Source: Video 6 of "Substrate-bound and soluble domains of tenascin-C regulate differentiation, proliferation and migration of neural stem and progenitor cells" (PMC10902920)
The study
The authors make fragments of the extracellular matrix protein tenascin-C (fibronectin type III domains A1D, CD, 78 and A124BCD, fused to human IgG Fc). They give them to mouse neural stem/progenitor cells as a coating or dissolved in the medium, and examine differentiation, proliferation and migration.

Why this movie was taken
It is the example for soluble A1D (25 µg/ml) in the migration assay. Cells from embryonic day 13 NMRI mouse cortex were grown as neurospheres, dissociated and plated on poly-L-ornithine with EGF, FGF2 and heparin. Single panel, greyscale transmitted light (looks like phase contrast). Green is a drawn track of migrated distance (ImageJ Manual Tracking), not fluorescence. Filming began about 2 h after seeding, one picture every 6 min for 96 h; about half the file's frames appear to be repeats. No clock or scale bar; the scale of this file is uncertain.

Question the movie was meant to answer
How far, and along what path, do the cells move over four days with soluble A1D?

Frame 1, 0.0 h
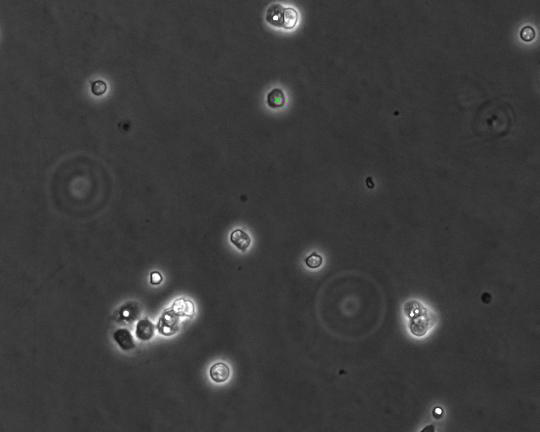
These are mouse cortical neural stem/progenitor cells, the embryonic radial glia-like population that divides and gives rise to neurons and glia. EGF and FGF2, with heparin supporting FGF receptor signalling, favour division over differentiation. Poly-L-ornithine holds the cells mainly by charge, so it offers little specific integrin ligand. To migrate, a progenitor must extend a process, grip through it and pull its body forward with actomyosin. Tenascin-C is abundant in the germinal niche of the developing brain. Here its A1D domains are dissolved in the medium, where they could occupy cell receptors without serving as a fixed foothold, although some may adsorb to the substrate. The movie follows how far cells then travel, but it has no control in the same view.

About 2 h after seeding, most cells are still compact and rounded, with strong phase halos and no clear long processes, so they have settled but hardly spread or polarised. The cell chosen for tracking sits alone, and its track is only a starting point. Other cells form pairs or a small cluster, through incomplete dissociation, re-adhesion or recent division. Several clustered cells are dark; they may be flatter, or damaged by dissociation, and their later behaviour should help decide. The small, very bright bodies are probably shrunken dying cells.

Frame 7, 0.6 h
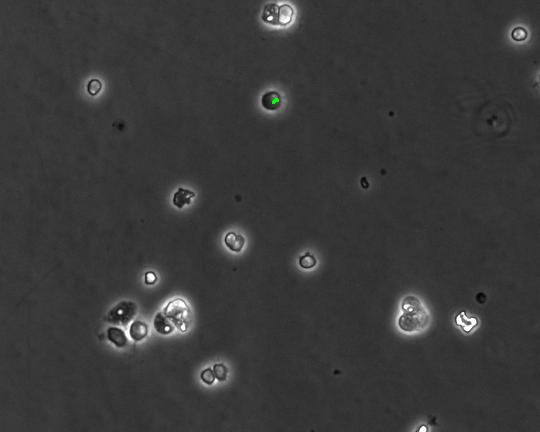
One progenitor has divided: the solitary, smooth, rounded cell below the cluster is replaced by two smaller cells in contact. The split falls between 0.2 and 0.3 h, fast enough for anaphase and cytokinesis, so this cell was probably already in mitosis, rounded by cortical actomyosin, when filming began. Soluble A1D and weak adhesion have therefore not prevented division in medium containing EGF and FGF2, although a single division says nothing about rate.

Migration has not visibly begun. The tracked cell's small displacement is close to the shift shared by fixed debris, so it is mostly stage drift. That cell has darkened, as has one in the bright part of the cluster, and a dark cluster neighbour has broadened slightly. This weakly favours early flattening over damage, but no long process has formed.

Two irregular bodies, one very bright, have probably sunk onto the substrate from above the focal plane; their crumpled shapes suggest dead cells or debris.

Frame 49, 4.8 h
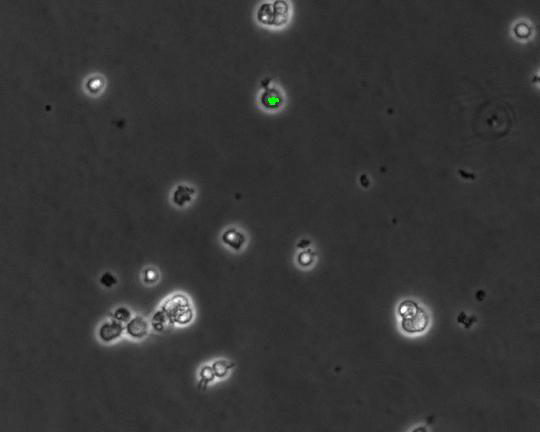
The surviving progenitors are now probing the substrate, but they are not yet migrating. The two daughters of the early division, still touching, put out short processes from about 0.8 h; these retract and regrow on different sides several times, and thin ones are present again at 4.8 h. The isolated cell at upper left and the tracked cell also make brief, stubby protrusions. Probably actin-driven extensions form but grip poly-L-ornithine too weakly to transmit traction, so they retract. Whether soluble A1D contributes cannot be judged without a control. The tracked cell has essentially stayed in place.

Other cells are deteriorating. The large dark cluster cell shrinks steadily to a fraction of its apparent area, and the dark cell beside the bright mass shrinks early and becomes granular. This overturns my earlier lean towards flattening and suggests death after dissociation. Their two smoother neighbours instead stay intact and extend transient processes, so darkness alone did not mark damage. The solitary cell between the cluster and the tracked cell turns granular after about 1.3 h, probably also failing.

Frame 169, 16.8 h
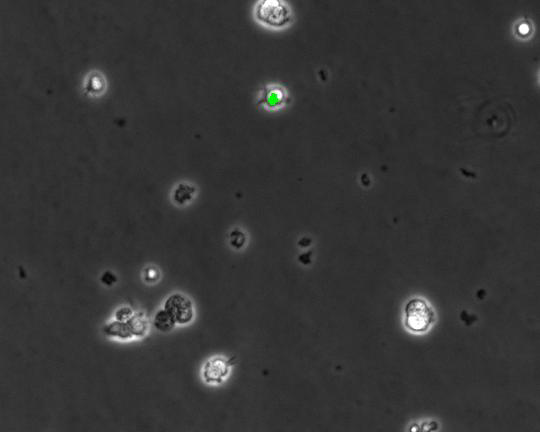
The population is sorting into dying cells and survivors that stay active without travelling. The bright mass in the cluster turns dark and granular within about 0.4 h, between 8.0 and 8.4 h, probably because its membranes became permeable and the cytoplasm leaked out, lowering its refractive index. The round cell to the right of the solitary granular cell collapses similarly by 10.0 h, and the granular cell itself becomes a small remnant by 11.8 h, supporting the earlier suspicion that it was failing.

Survivors keep remodelling. The isolated upper-left cell points its process in different directions over successive hours, and the tracked cell makes short extensions, yet both bodies stay put. Without a stable leading process, pulling forces probably never build up on one side. The early daughters pack closely together but still put out fine processes, at 11.0, 13.8 and 16.8 h. The two smooth cluster cells spend their movement on the shrunken corpse of their dark neighbour, which passes from above them at 9.2 h to below at 13.8 h and back above by 15.8 h. The right-hand group rearranges in place. Cell–cell adhesion, perhaps cadherin-based, may be outcompeting grip on poly-L-ornithine. A role for A1D remains untested here.

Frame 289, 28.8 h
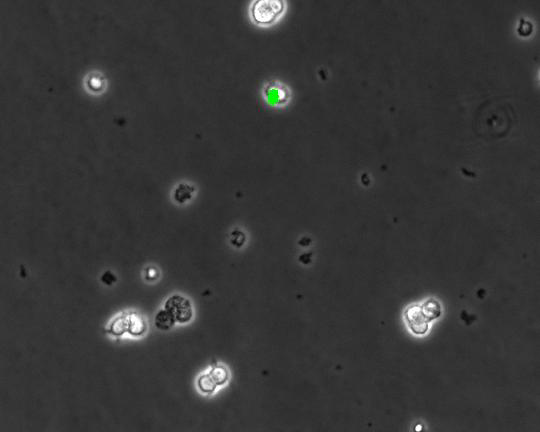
The survivors are spending their motility on reshaping and on one another, still not on travel. The early daughters stay together throughout and switch repeatedly between one bright, rounded outline and two lobes: single at 21.6 and 22.8 h, clearly two cells at 23.6 h, single again at 24.4 to 25.2 h. They stretch end to end with short protrusions at 26.8 h, then settle as two cells. Probably one cell climbs over the other and slides off again under cortical tension; with two cells before, between and after, this is not evidence of a new division. The left and right groups also shuffle in place, which supports cell–cell adhesion outcompeting the substrate.

The isolated upper-left cell shows why probing fails: it extends a long, thin process at 18.8 h and withdraws it within an hour, then makes only short ones on changing sides, as at 20.8, 23.0 and 26.2 h, and is nearly smooth by 28.8 h. This could be quiescence, loss of grip or early decline. The tracked cell redirects short processes, and its body shifts only a fraction of its diameter.

The bright cell near the upper-right corner loses its refractile core gradually, from about 17 to 28 h, and shrinks, probably a slower death than the earlier collapses. The granular cluster cells remain inert, consistent with death.

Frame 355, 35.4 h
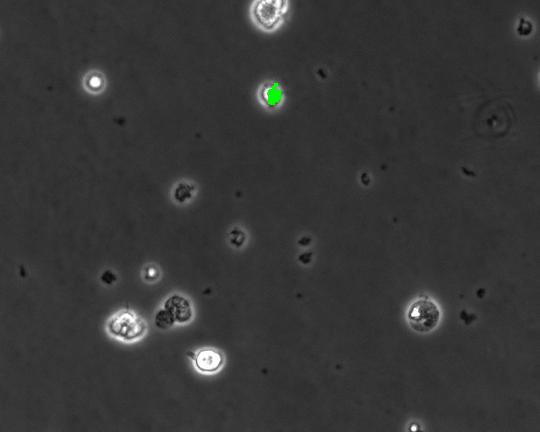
Survival, not travel, is what changes most: the active right-hand group collapses abruptly. Its lobes stay bright and mobile, gather into one compact body by 34.2 h, and within 0.2 h are replaced by one dark, granular sphere with a bright inclusion, which stays that way. This resembles the earlier collapse in the cluster and probably reflects membrane failure and loss of cytoplasm. The whole group changing together into one smooth outline suggests its lobes may have shared cytoplasm, though tightly packed cells dying together would look similar.

The early daughters share one outline for much of this interval, rounding up and stretching into a waisted pair within a few tenths of an hour, as at 32.4 and 33.8 h, with short processes that come and go. Such quick reversals fit one cell stacking on the other; fusion cannot be excluded while no clear boundary separates them. They shift only about half a body width. The left group remodels around its dark, granular part, probably the clinging remnant of the cell that shrank early.

The tracked cell swings back and forth by up to half its diameter, ending about a third of a diameter to the left. The isolated upper-left cell stays round with at most a faint stub, favouring quiescence or decline.

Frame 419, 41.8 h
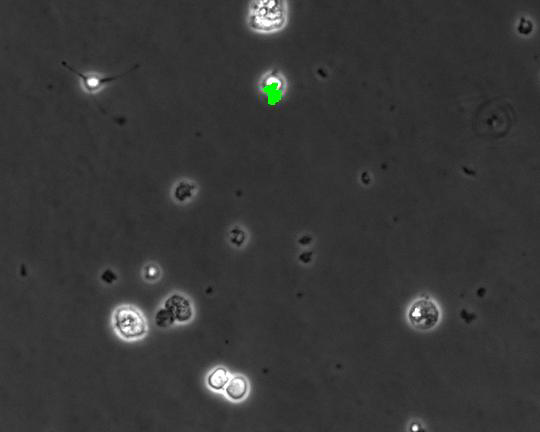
The isolated upper-left progenitor has restarted polarised outgrowth, correcting my lean towards decline. It is still round at 41.4 h, then by 41.8 h carries two long, thin processes on opposite sides and a fainter third. Such rapid extension probably combines actin-driven tips with microtubules filling the shafts. Its body stays put, perhaps because opposing processes balance their pull; their shape alone cannot show neuronal commitment. At the same time the cell or tight group at the top edge, smooth until 41.4 h, becomes coarse and vacuolated, probably under stress.

The early daughters jump together by more than a body length between 35.4 and 35.6 h, then turn and wander back partway. With only short protrusions and no visible leading process, this looks more like loss of grip and rolling than directed migration. They show as two distinct cells by 39.4 h, form one small ring at 39.8 h and are two again by 40.8 h. The ring is about one cell wide, so one probably stood on top of the other, which favours stacking over fusion; a hidden division cannot be excluded.

The tracked cell swings up and down by about half a diameter throughout, with less net shift. The left group keeps reshaping, then compacts into one smooth outline, retaining its bright halo, so it has not collapsed. The right-hand sphere stays inert, supporting death.

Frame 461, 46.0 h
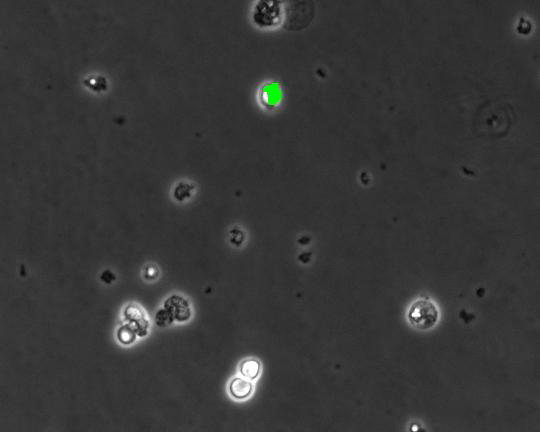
Two more cells die abruptly, soon after they looked active. The isolated upper-left progenitor still has long processes at 42.4 h, but they shorten over the next 0.4 h while the body stays bright, and by 43.0 h only a dark, granular remnant is left. Its renewed outgrowth therefore did not signal recovery, as I had suggested; withdrawal of the processes came just before the body failed. The cell or tight group at the top edge, already coarse, turns dark and granular by 42.4 h and inflates a smooth blister, which swells and pales by about 43 h and persists. This suggests membrane detaching from its cortex and filling with fluid, as in necrotic death; what triggers either death is not visible.

The early daughters alternate between one outline and two lobes within roughly 0.7 h, repeatedly. Such rapid reversal favours stacking and rolling over fusion or repeated division, and they drift less than one cell diameter overall. The left group loosens by 46.0 h into a round bright cell beside paler, granular partners, some perhaps failing. The tracked cell drops about half a diameter by 42.8 h, rises and drops again over its own track, so its motion adds path length but little net travel.

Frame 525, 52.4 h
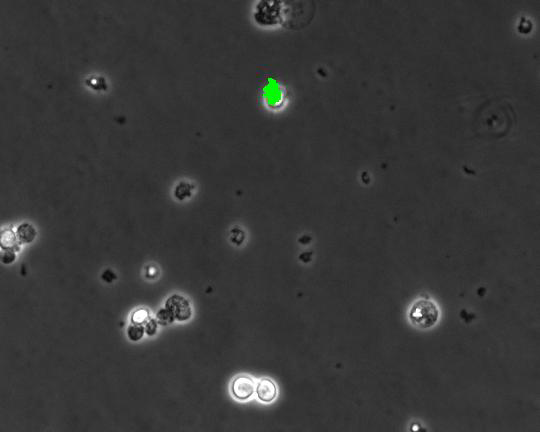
Death continues in the left group: its round, bright lower cell, still intact at 46.0 h, is dark by 46.4 h, probably through membrane failure. From about 48 h one bright survivor keeps changing shape while granular neighbours shift around it, so it probably tugs on remnants still stuck to its surface.

The early daughters move around each other rather than rolling as a pair, which refines my earlier reading. The larger cell holds nearly the same spot while its partner appears on almost every side of it: upper right, right, below, and left at about 51.6 h, before lying on the right again at 52.4 h. It can change sides by up to half a turn within 0.2 h, so these are swings back and forth whose direction cannot be followed, not one steady orbit. The larger cell is probably anchored to the substrate, with the more angular partner gripping mainly the anchored cell.

A group containing one bright and two granular cells enters from the left edge after 50.3 h. Fixed debris does not shift with it, so this is real displacement, by crawling or loose drift. The tracked cell still wobbles around its own track, with little net travel.

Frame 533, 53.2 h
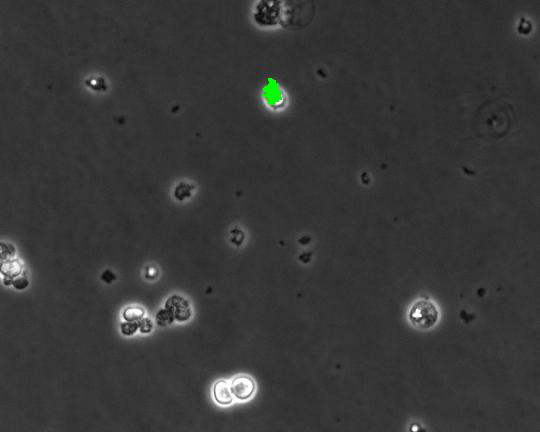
The surviving cells keep expending motility on objects stuck to them, and in the left group this now opens a contact. The bright survivor flattens to a long oval and pulls away from the larger granular bodies, leaving a gap by about 52.8 h, while two smaller remnants move with it. A similar gap was open at 51.4 h and closed again, so the contact is loose rather than newly broken. That supports my earlier idea that it tugs on dead neighbours: probably its cortex contracts and the weakest adhesion yields first.

The early daughters keep swinging. The larger cell holds its place as its partner lies on its right, then at its upper right, lower right, beneath it and on its left within about 0.8 h, again fitting an anchored cell with a partner gripping mainly it.

The live cell at the left edge moves about one and a half of its diameters downward, mostly by 52.8 h, while its granular members turn around it. It is probably crawling or rolling with dead cargo, though passive drift remains possible. The tracked cell makes no clear net advance.

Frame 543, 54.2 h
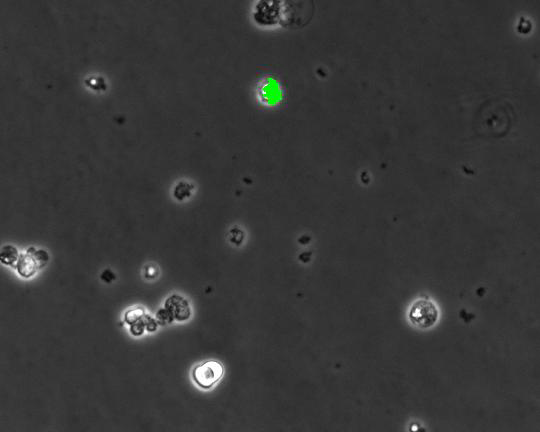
The early daughters slip off their anchor and set up a new one, so I should correct my earlier picture: their grip is temporary, not fixed. Both cells shift about one cell diameter by 53.4 h. One position then stays occupied while the partner swings from its lower left, beneath it, to its right by 53.9 h, the reverse of the previous orbit. They finish overlapped in one outline, probably stacked. Adhesion between them evidently outlasts their weak hold on the substrate, and the reversal argues against a stable internal polarity steering them.

The left group's broken contact re-forms by about 53.5 h, so the bright survivor's pull did not free it; it keeps reshaping as its remnants shuffle. The live cell at the left edge moves inward by less than a diameter while its granular cargo turns around it. Some loose debris also moves, so passive drift remains possible. The tracked cell shifts about a quarter diameter back across its own track.

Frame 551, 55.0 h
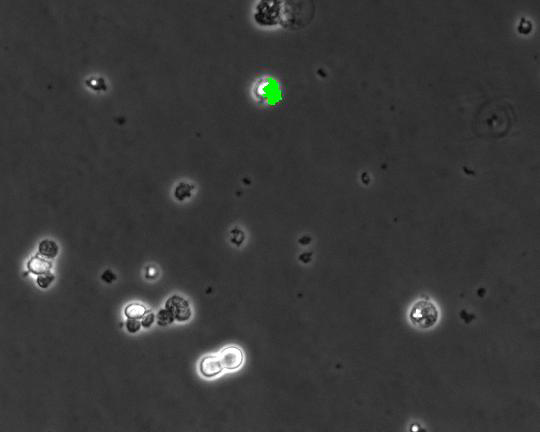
The early daughters have swapped roles, which corrects my picture of the larger cell as the anchored one. They come out of their overlap by 54.3 h as two lobes. The more angular cell now keeps roughly its place, while the rounder partner moves from its upper left, over the top, to its lower right by 54.7 h, then lies at its upper right by 55.0 h. Judging by shape, either cell can hold the substrate, probably through small, short-lived contacts, and the other pivots around it by cell–cell adhesion. The direction flips again, and the anchored cell itself slips about half a diameter, so neither pulls persistently.

The live cell at the left edge moves inward about half a diameter. Its granular cargo crowds over it at 54.7 h, then reappears above and below it. Nearby debris stays put this time, favouring active crawling or rolling over drift. The left group only reshapes, and the tracked cell shifts slightly left with no real advance.

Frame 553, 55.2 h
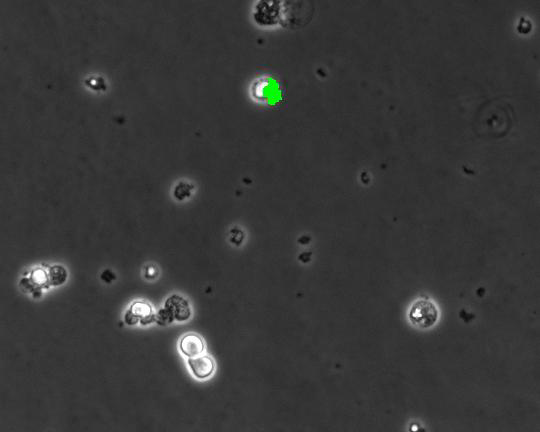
The early daughters pivot again: the more angular cell slips less than half a diameter while its rounder partner swings from its upper right to its upper left, probably over the top, in about 6 to 12 minutes. Judged by shape, the same cell has kept the hold on the substrate since the last swap, but the partner's direction has reversed. This supports strong cell–cell adhesion around a weak, slipping foothold, with no lasting polarity. Such speed suggests that cortical contraction or slight loosening lets the pair swivel, rather than the partner crawling on its own.

The live cell at the left edge rounds up and shifts about half a diameter downward, as its granular cargo turns about a quarter-turn clockwise: the upper body goes to its right, the lower one to its left. Turning together suggests the cell rolls with its cargo, though moving cortex could also carry it. In the left group, the bright survivor presses over its small remnants without breaking free. The tracked cell makes no real advance.

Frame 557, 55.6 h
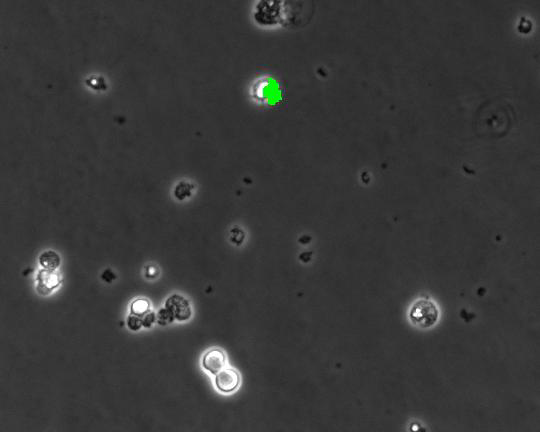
The early daughters lose their foothold again and travel together about one cell diameter down and to the right. By 55.4 h the angular cell has lost its corners and both are smooth spheres, so the anchoring contacts probably let go and cortical tension rounded it up. I can no longer tell the two apart: either the pair slid while turning, or one swung around the other. Their shared contact persists throughout. They then turn partway back by 55.5 h, so this again looks more like slipping and rolling than directed migration.

At the left edge, the large granular body swings from the live cell's right to above it, reversing the earlier clockwise turn, as the live cell moves inward about half a diameter. A small dark remnant now lies apart to its left, probably shed cargo, though loose debris is possible.

In the left group, the survivor draws up off its two small remnants, exposing them while remaining attached. The tracked cell makes no real advance.

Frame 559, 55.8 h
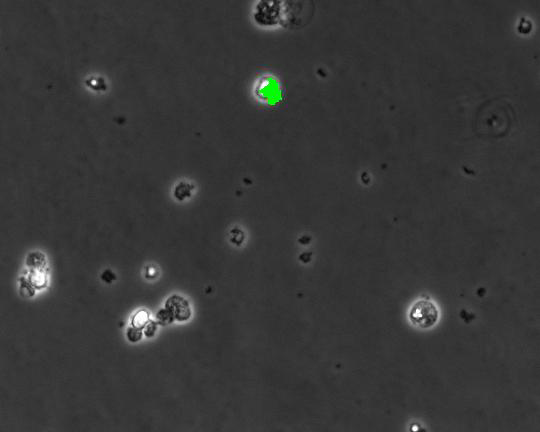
The early daughters lose their hold completely: both are smooth, bright and touching at 55.6 h, and by 55.8 h neither is in view. They probably detached together and were carried off by fluid movement. Death in place is unlikely, because earlier deaths left dark, granular bodies and here nothing remains, and crawling out of view this fast is implausible. Fixed debris has not shifted, so the field did not move. This supports the weak, slipping foothold: once the pair had rounded into spheres, few contacts probably remained to resist a slight current.

In the left group, the survivor shifts about half a diameter downward with its two small remnants, while the larger granular bodies stay put and a short bright bridge links it to them, so adhesion still tethers it. The live cell at the left edge moves back outward with its cargo, reversing its recent advance; crawling or the same current could explain this. The tracked cell only wobbles back over its track.

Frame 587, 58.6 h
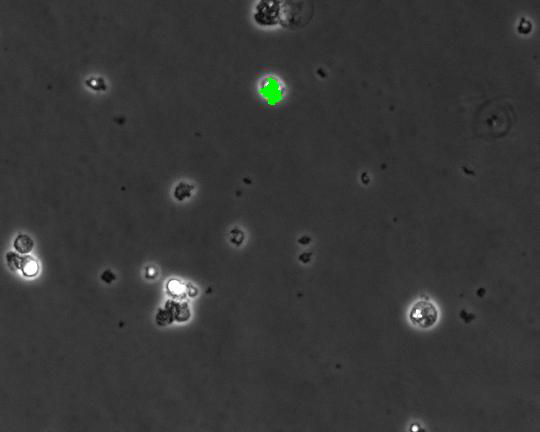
The left survivor has worked its way around its dead neighbours without leaving them. By 56.3 h it is drawn back against the larger granular bodies, and by 56.7 h it sits above them, more than one cell diameter from its start, where it then stays. Those bodies and nearby debris hardly move, so drift is unlikely. Probably the bridge seen earlier was an adhesive link that shortened under cortical tension, after which the cell climbed or pivoted around its heavier, better-anchored partners. A second bright lobe comes and goes beside it, leaving a small pale body at 58.6 h; a bleb or an overlapping remnant is likelier than division.

The live cell at the left edge is covered by its cargo from 56.7 to 57.7 h, then re-emerges, and by 58.6 h the cargo has turned anticlockwise around it. Its net displacement is small.

The early daughters have not returned, consistent with detachment. The tracked cell shifts only about a fifth of its diameter, over its own track.

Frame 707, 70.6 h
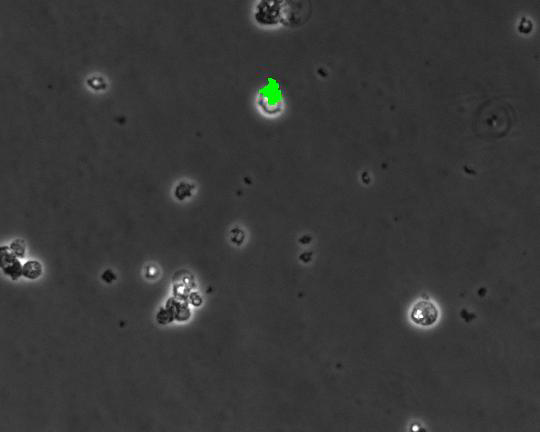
The last active cells on the left die here, leaving the tracked progenitor as the only one clearly still moving. The live cell at the left edge swings with its cargo until 61.2 h, then stretches out: by 61.6 h it is drawn into a spindle, and by 61.8 h a long, tapering process runs along the field edge. By 62.4 h the bright body and the process are gone, and a pale body among the cargo darkens into a granular clump by about 64 h, which then barely changes. The isolated upper-left cell also died soon after sudden outgrowth, so the stretching may be a late reaction of a failing cell, although part of this one could have left the field. That the group freezes when the cell dies suggests its wandering was mostly active crawling or rolling.

The left survivor broadens and dims over the same period, and by 64.0 h is granular with a pale dome and bright inclusions, then stays almost frozen. Membrane failure with fluid-filled blistering, as in the top-edge cell, is likely; a shared cause such as lost adhesion or depleted growth factors is only a guess.

The tracked cell shifts about two-thirds of a diameter downward, mostly between 62.6 and 66.6 h, without a persistent leading process, then only wobbles. Nearby remnants hold still, so the cell itself moved, but its net travel remains small.

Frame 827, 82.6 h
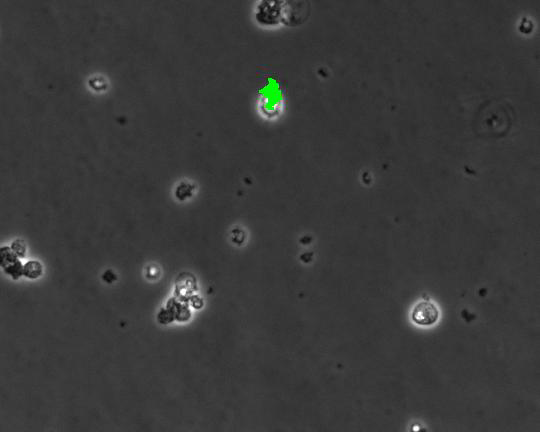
The tracked progenitor is still alive and mechanically active, but its movement cancels itself out. It sinks slightly down and left by 72.6 h, climbs back under its own track by 78.6 h, then drops again by 82.6 h: a swing of about two-thirds of a diameter for little more than a tenth of a diameter net. Neighbouring remnants stay fixed, so the cell itself moves. Probably its cortex contracts and contacts on poly-L-ornithine release and re-form on changing sides, with no lasting front; the drawn track hides much of the cell, so short protrusions could be missed.

The cell also remains single after 82 h with EGF and FGF2, with no division seen in the sampled views, so it may be cell-cycle arrested or simply stressed by isolation; soluble A1D's role remains untested.

The left survivor's pale dome rounds slightly, probably passive swelling. The other remnants are essentially unchanged, supporting their death.

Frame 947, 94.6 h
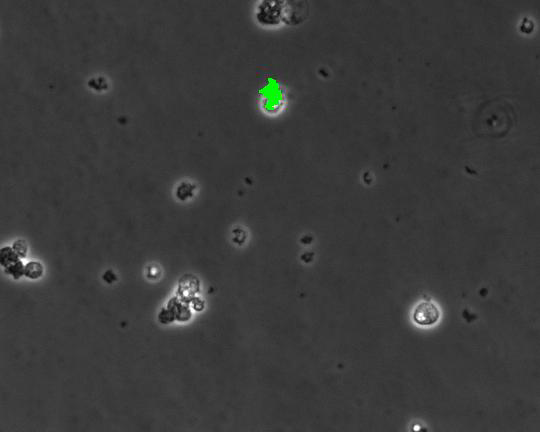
The tracked progenitor remains mechanically active almost to the end of filming, but still goes nowhere. It rises back under its own track by 84.6 h, edges right, sinks again by 88.6 h and then only wobbles, ending within about a third of a diameter of where it was at 82.6 h while neighbouring remnants hold still. From 94.2 to 94.6 h a faint, short extension shows on its right side. Its bright halo and independent movement indicate that it is alive, and it is still one cell. Its entire track spans little more than one cell diameter, so four days of motility have produced path length rather than migration. Probably cortical contraction keeps shifting its weak contacts without establishing a front. Whether soluble A1D limits travel cannot be decided without a control.

The upper-left remnant loses its bright centre between 89.2 and 89.4 h and stays dark and ragged. Since that cell looked dead by about 43 h, this is probably the late rupture of a last sealed compartment in its corpse rather than a new death; nearby debris stays sharp, arguing against a focus change. The other remnants barely change.

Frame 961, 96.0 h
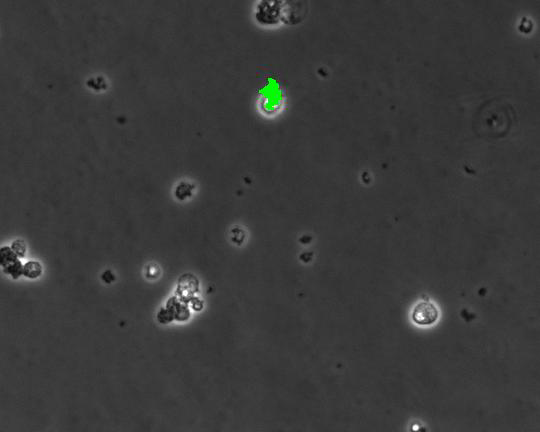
The tracked progenitor makes one last small shape change and ends the film alive but without having migrated. Its outline broadens and becomes uneven at 94.8 h, with a stubby bulge on its left that is still faintly visible at 95.1 h. By 95.5 h the cell has rounded into a smooth, bright profile, which it keeps to the end. It settles lower by only about a tenth of its diameter, beyond the slight leftward shift that all the fixed debris shares. Probably a short actin-driven protrusion failed to hold on poly-L-ornithine, and cortical tension then rounded the cell up again.

The other remnants stay unchanged, consistent with their death.

Over 96 h in soluble A1D, this cell kept remodelling but neither travelled far nor visibly divided, while its neighbours mostly died or detached. Poor adhesion or failing health could explain that as well as A1D could, so this movie alone cannot assign the cause.

